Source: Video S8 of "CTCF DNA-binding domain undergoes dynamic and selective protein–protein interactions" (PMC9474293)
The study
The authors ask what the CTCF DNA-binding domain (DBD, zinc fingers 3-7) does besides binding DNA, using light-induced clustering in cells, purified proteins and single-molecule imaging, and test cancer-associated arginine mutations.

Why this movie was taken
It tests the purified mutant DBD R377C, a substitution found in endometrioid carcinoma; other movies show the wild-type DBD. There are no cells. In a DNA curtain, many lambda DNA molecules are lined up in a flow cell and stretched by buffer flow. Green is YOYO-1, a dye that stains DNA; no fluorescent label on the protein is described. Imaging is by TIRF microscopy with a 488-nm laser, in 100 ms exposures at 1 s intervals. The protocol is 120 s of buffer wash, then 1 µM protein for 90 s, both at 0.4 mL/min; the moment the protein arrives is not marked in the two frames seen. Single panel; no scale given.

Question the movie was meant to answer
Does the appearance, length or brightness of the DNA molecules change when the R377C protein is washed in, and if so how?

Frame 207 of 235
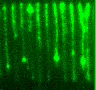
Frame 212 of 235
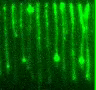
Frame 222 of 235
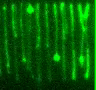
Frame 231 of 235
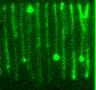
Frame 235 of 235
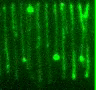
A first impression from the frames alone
Two strands split into a dim upstream half and a bright, straight downstream half with a sharp boundary, without retracting. Seen: the downstream part of both strands becomes a narrow, bright stretch that starts roughly two thirds of the way to the free end. Its upstream edge sharpens by frames 221-235, while the free end creeps by only a few percent at most. Established: in DNA tethered at one end, tension falls smoothly toward the free end, so a smooth change is expected, not a step. Inference: the strand may hold two states side by side. Options are a zipped or side-by-side bridged segment, a downstream part stuck to the surface within the TIRF layer, or upstream dye loss that stops at a sequence boundary (lambda has GC-rich and AT-rich halves). This would be a second mode of response, distinct from the compact tips at positions three, seven and ten.

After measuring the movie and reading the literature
Bright lower DNA segments in a misassigned CTCF movie
Two of eleven DNA positions end up dim in the middle and bright beyond a sharp edge while their ends barely move, but the movie most likely shows the normal CTCF fragment rather than the cancer mutant, and crowding of several DNA molecules at one position could explain the pattern.

What is missing comes first: nothing in this file counts the DNA molecules at each position, stops the flow, or shows the protein. The cause of the pattern is therefore inferred.

The pattern is real, at 2 of 11 positions. After the DNA changes abruptly at frames 197-203, the ninth strand becomes dim in the middle and bright beyond a sharp edge at row 51. The step is 2.2-fold and the free end retreats only 2-3% of its length. The eleventh shows a 2.8-fold step at row 49, but is fused with the tenth strand higher up, so its upper half is shared. Only the ninth is clean. The bright parts are not saturated.

The experiment is probably not the one named. Compact bright spots rise from 13 to 37 per 100 pixels here and from 10 to 50 in mmc14, but stay at 20 to 21 in mmc15. The paper says that R377C does not shrink DNA, and Fig. 4G shows an unchanged R377C curtain that resembles mmc15 and a wild-type curtain that resembles mmc14. The present movie is most likely S7b, wild type at low density. No frame is labelled, so this is inferred from content. A mutant-specific mode is not supported.

Crowding is the leading account, at about 45%: wild-type protein draws loose or overlapping DNA into a narrow bundle. Before protein, strand 9 already dimmed at row 53, as if a shorter molecule ended there. Strands 10 and 11 join, as do strands in mmc14. Several measurements go against this. Strand 11 had no earlier end near its step, strand 9 hardly widens, and its sudden gains at frames 209 and 218 are only about three standard deviations, the first shared with neighbours. DNA lying down within the TIRF layer is the main rival, at about 25%. General loss of upstream signal, to about 0.55 near the barrier, sharpens the contrast.

Repetition is weak. In mmc14, moderate steps rise from 15 of 95 strands to 43 of 94, but strong ones do not (10 of 95, 11 of 94). In mmc15 the count is 21 of 95 both times. In this movie the detector scores 4-5 of 9 before and 7 of 10 after. Step positions in mmc14 scatter, which argues against one sequence boundary.

The nearest paper opened, on HP1-alpha, shows compacted and uncompacted segments on one DNA with a retracting end. Only an extended bright segment, clean on one strand, is left as new. The useful result is the likely wrong label.

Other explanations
1. Lower DNA lies down or sticks within the TIRF layer (about 25%). For: strand 9 total rises from 10-11 thousand to 18-24 thousand at protein arrival; rows 55-60 brighten 1.25-1.37x across the field; ends barely move. Against: it does not by itself give a sharp edge. Not separable without a flow stop.
2. Upstream dye loss or bleaching alone (about 15%). For: rows 5-20 fall to 0.54-0.57 of earlier brightness across the field. Against: cannot explain the lower gain.
3. Two states on one DNA, set by sequence or phase (about 8%). For: edges at rows 51 and 49. Against: in mmc14 steps >=1.5x scatter over rows 30-65; 9 of 11 positions here lack the pattern.
4. Saturation or codec artefact (about 2%): against it, a check.
Remainder: unknown.

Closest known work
Nearest: PMC7932698 (opened), HP1-alpha on DNA curtains: one YOYO-1 DNA carries a compacted and an uncompacted segment. Same: assay, and two segments on one strand. Differs: there the compacted part is a retracting end; here the bright part stays extended. What is left as new is only this extended bright segment, seen cleanly on one strand.
PMC9474293 (opened): same experiment; shrinking and clusters, no split strands.
PMC7373190 (opened), Cren7/Sul7d: tension highest at the tether and zero at the free end; bridging retracts lambda into globules. Differs: ends retract.
PMC12725741 (opened): simulation of sequence-dependent co-condensation, partial lambda; no extended bright half.
PMC10195810 (opened): similar protocol; DNA with protein shrinks and meets nearby molecules when flow stops.
PMC11194110 (opened): full-length CTCF zinc fingers cluster on doubly tethered lambda; bridging discussed, no such pattern.
PMC4557362 (search only, not opened): YOYO-1 dissociation depends strongly on tension.

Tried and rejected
Saturation and codec freeze (rejected). Main movie as a crop of mmc14 or mmc15: best correlations 0.34-0.67, no convincing match; treated as a separate field. One fixed sequence boundary: steps scatter in mmc14. My earlier reading of discrete transfer of DNA down strand 9 at frames 209 and 218: withdrawn as evidence, since the jumps are 2.8-3.4 SD and the first is shared with neighbours. Conservation of signal along strand 9: inconclusive, since all lanes dim upstream and the frame-209 rise has no matching upstream loss. The mid-strand step detector fires on noise and crossings, and on the main movie before protein almost as often as after.

